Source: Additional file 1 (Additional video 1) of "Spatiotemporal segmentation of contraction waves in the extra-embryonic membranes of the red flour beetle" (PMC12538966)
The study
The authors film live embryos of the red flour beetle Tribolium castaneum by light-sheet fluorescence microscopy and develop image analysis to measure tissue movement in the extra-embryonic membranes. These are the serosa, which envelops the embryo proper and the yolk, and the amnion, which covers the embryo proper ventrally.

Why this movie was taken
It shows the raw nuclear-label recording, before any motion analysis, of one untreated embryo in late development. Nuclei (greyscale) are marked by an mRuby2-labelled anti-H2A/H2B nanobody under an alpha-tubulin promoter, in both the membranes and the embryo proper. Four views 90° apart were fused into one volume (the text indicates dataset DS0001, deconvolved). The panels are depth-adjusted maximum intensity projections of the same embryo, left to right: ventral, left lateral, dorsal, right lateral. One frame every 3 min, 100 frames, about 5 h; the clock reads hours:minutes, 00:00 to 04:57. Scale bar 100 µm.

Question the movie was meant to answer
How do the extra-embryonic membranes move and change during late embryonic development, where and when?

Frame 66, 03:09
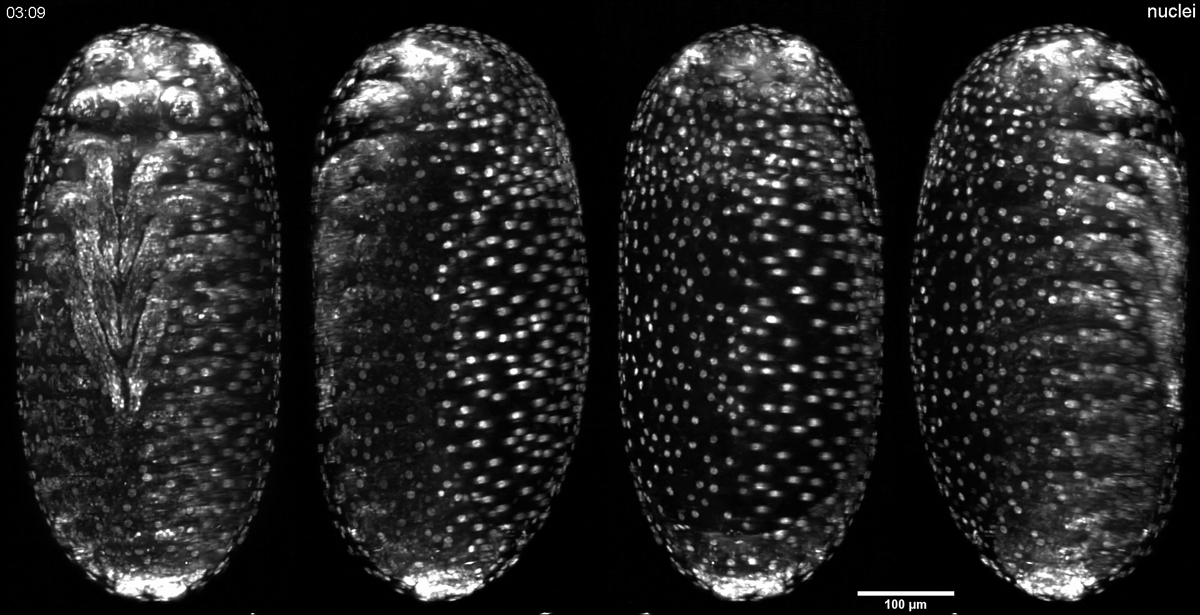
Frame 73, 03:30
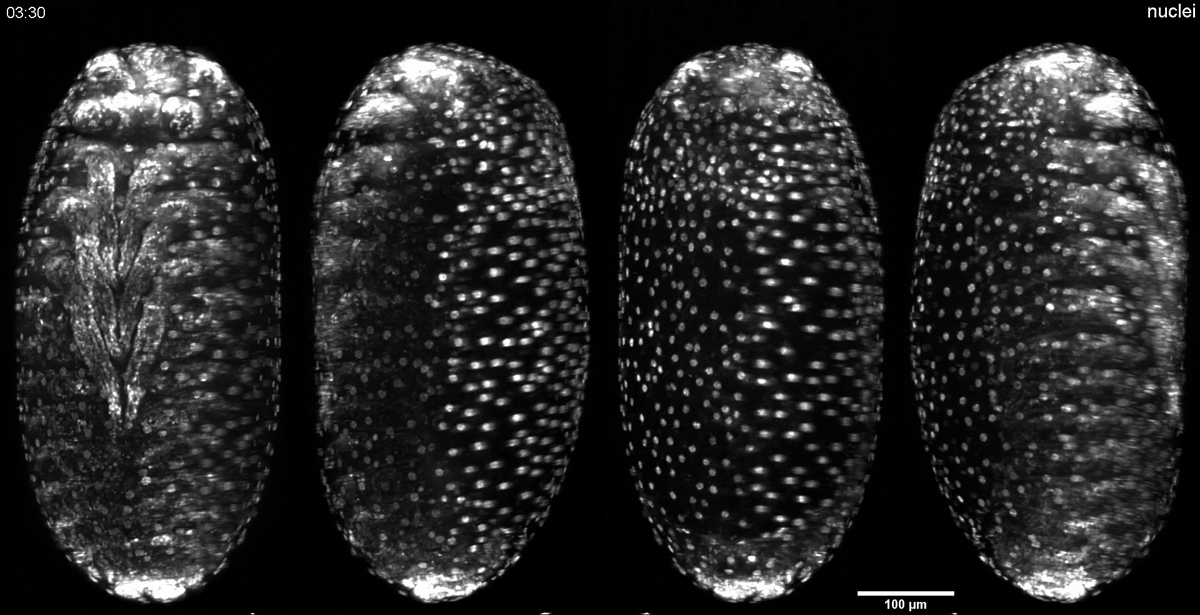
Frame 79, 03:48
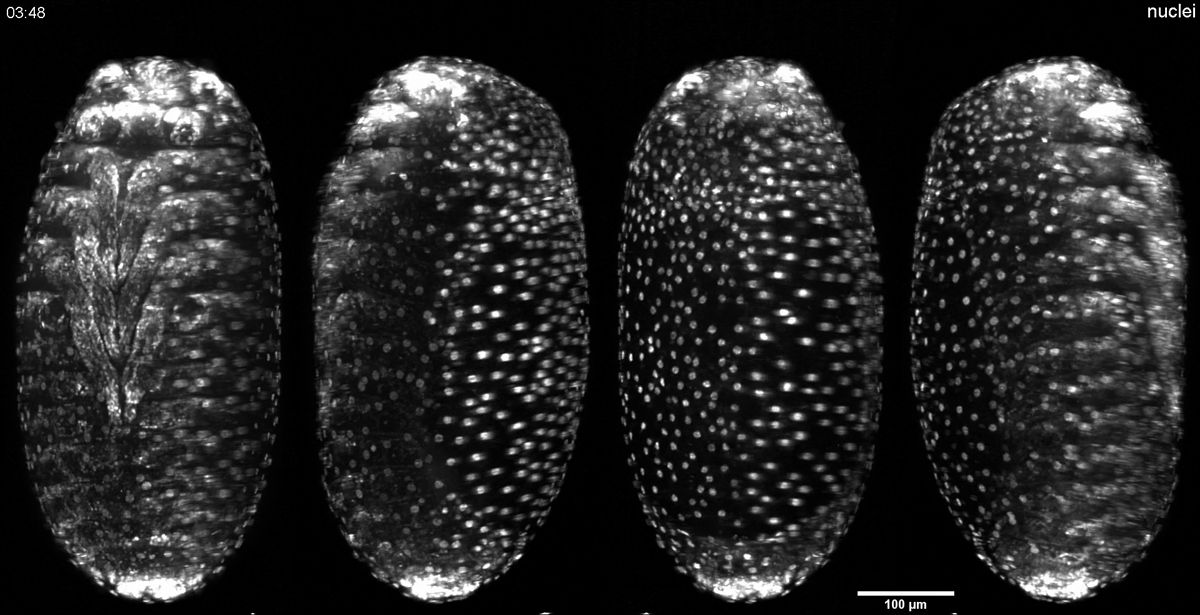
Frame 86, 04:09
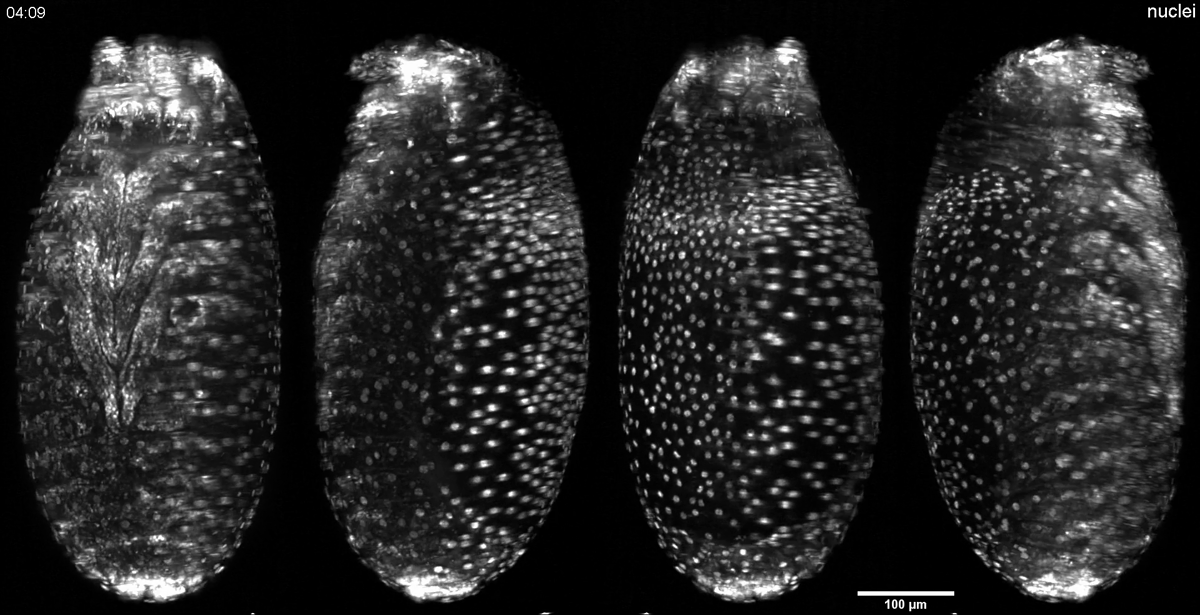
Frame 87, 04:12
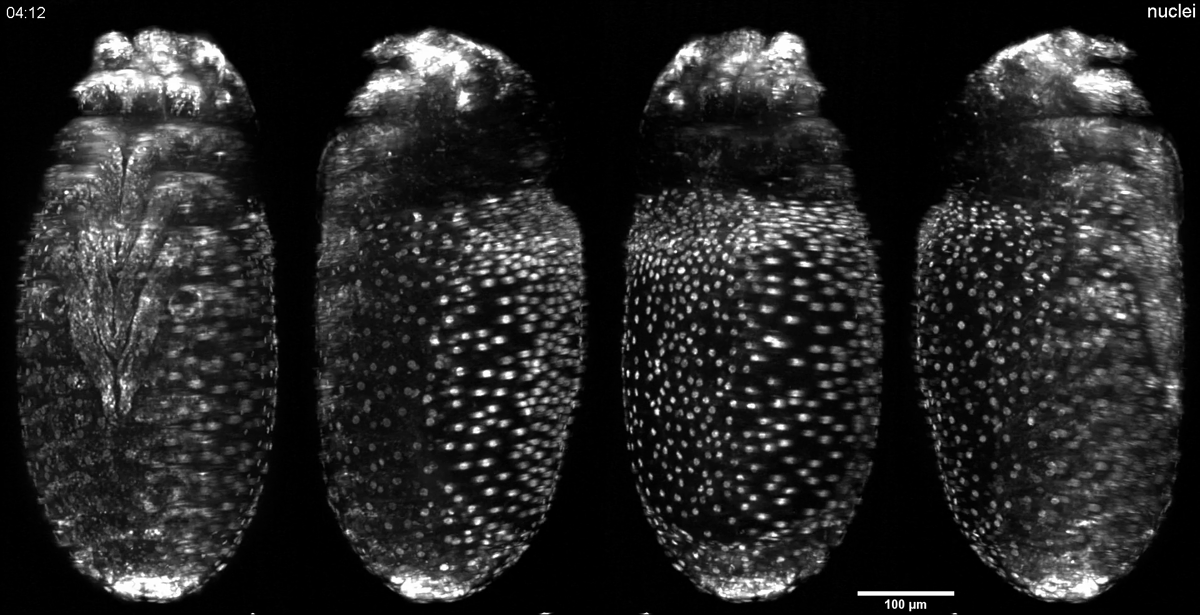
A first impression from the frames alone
Abrupt, lasting collapse of the head-end space about 40 min before visible rupture. Seen: between 03:24 and 03:27 the membrane outline at the head drops back about 17 µm in one frame and does not recover, unlike the reversible flank pulses. The back behind the head flattens to a slope, and further tightening follows to 04:03. No retreating edge is visible. Inference: a step that persists suggests an irreversible event such as hidden amnion rupture, fluid loss or detachment from the eggshell, so opening may take place in two stages. Established: the amnion opens first in other work, but within minutes of the serosa, so a gap of about 40 min would be unusual if this is amnion rupture.

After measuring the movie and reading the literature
Membrane sac shrinks stepwise before it bursts
In the one flour-beetle embryo shown, the outline of the membrane sac pulled back from the head end in two sudden, lasting steps about 40 and 20 minutes before it tore open, one after each of the last two contraction waves, and the head sprang forward once the sac tore; the cause is untested.

What cannot be tested comes first. All movies show one embryo, only nuclei are labelled, and neither eggshell nor fluid is visible. The claim is therefore one event sequence in one embryo; its cause is inference.

The serosa envelops embryo and yolk and the amnion lies beneath it ventrally; both open at the head and withdraw. The first reader saw the head-end outline collapse about 40 minutes before opening. That is confirmed. The outline drops about 13 µm in one frame and 18 µm in two, in all four views, at least twelve times any earlier single-frame change. A second lasting step at frames 77-79 went unlisted as such. No other pre-rupture frame change reaches 2 px outside these two episodes.

The enclosed volume, estimated from stacked ellipses, falls about 4.3%, then to 8%, then to 10%, almost all at the head and with no bulge elsewhere. Since contents hardly compress, fluid probably passed out of the sac, unless the unseen shell caved in. On opening, the outline and head spring forward to about the original contour within 6 minutes, so the sac was probably still holding the head under compression.

Each of the last two of five pre-rupture waves was followed by a step; the first three were not. The authors' maps show convergence over the dorsum at both steps. But evidence for a causal link is thin. Dorsal motion fills 45-73% of frames, so two hits have a chance probability of 0.2-0.5; delays after the ventral stroke differ (3 frames and 1); rupture itself comes at a ventral stroke; and the wave before the second step is little faster than an earlier wave that left none. The collapse could also generate the strong flank motion.

Hidden amnion rupture, the first reader's leading idea, cannot be excluded, but it does not explain two steps or outward fluid loss, and published amnion opening precedes the serosa by only minutes (PMC4786423). Fluid loss and detachment from the shell fit better; neither is shown. Photodamage in this specimen remains possible.

The source paper plots the first step in Fig 1B-C as head-end vectors and a 'sporadic' velocity peak, without interpretation. Figs 2-4 and Additional file 3 show waves and rupture times, not outline or volume. The nearest known work, PMC4786423, reports squeezing after rupture. What remains new is the two-step lasting retreat before rupture, and recoil, in this embryo. Outlines from DS0002-DS0009 would be the first test.

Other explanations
These overlap and need not sum to 100%. (1) Hidden amnion rupture at the first step, about 15%. For: abrupt, lasting. Against: no edge seen (weak, a nuclear label cannot separate the layers); a second step; it would not by itself move fluid outside the serosa; published amnion-serosa delay is a few minutes (PMC4786423). (2) Anterior serosa letting go of eggshell or cuticle, about 45% as trigger. For: lasting departure from the former contour, head end only. Against: does not by itself explain volume loss; adhesion not imaged. (3) Small leak through the serosa, about 25%. For: fast volume loss. Against: compression evidently persists for 39 min. (4) Embryo movement or muscle activity drawing the head back, with membrane following, about 10%. Against: the first-step outline falls 17.75 px while the head region shifts about 8 px. (5) Eggshell buckling inward, about 12%. The shell is invisible; full recoil argues against permanent collapse. (6) Photodamage or drying of this specimen, about 12%; untestable here. (7) Registration or drift artefact, under 3%: posterior outline fixed and four panels agree.

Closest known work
Nearest: PMC4786423 (opened, passages). Same: the serosa drives withdrawal and pulls tissue off the eggshell, squeezing the abdomen after rupture; amnion opens first, serosa a few minutes later. Differs: no lasting head-end shrinkage before opening in the passages read, and serosal cells are described as static until rupture in hourly tracks. Left as new: two lasting pre-rupture steps in one embryo and the recoil. PMC12538966 (source, opened): velocity of the first step plotted, not interpreted. PMC3828757 (opened, passages): rupture under the head; rhythmic dorsal pulses in early dorsal closure. PMC4117572 (opened, passages): serosal cuticle adheres to vitelline membrane. PMC9574626 (opened, passages): small amniotic cavity, pulsatile amnion. PMC11274815 (opened, passages): nothing comparable found. PMC7536231 (search listing only): zen2 in late membrane function.

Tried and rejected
Drift or panel shift; threshold dependence; repeated frames; compensating trunk bulge, none; visible membrane edge before frame 85, none seen, weak with a nuclear label. First mask clipped the top 29 rows and was replaced. A claim that steps are statistically locked to the dorsal phase was tested and dropped: chance 0.2-0.5. Simple wave-size threshold: only weakly supported. Optical flow around rupture is rough and not relied on. Literature searches found no pre-rupture shrinkage.

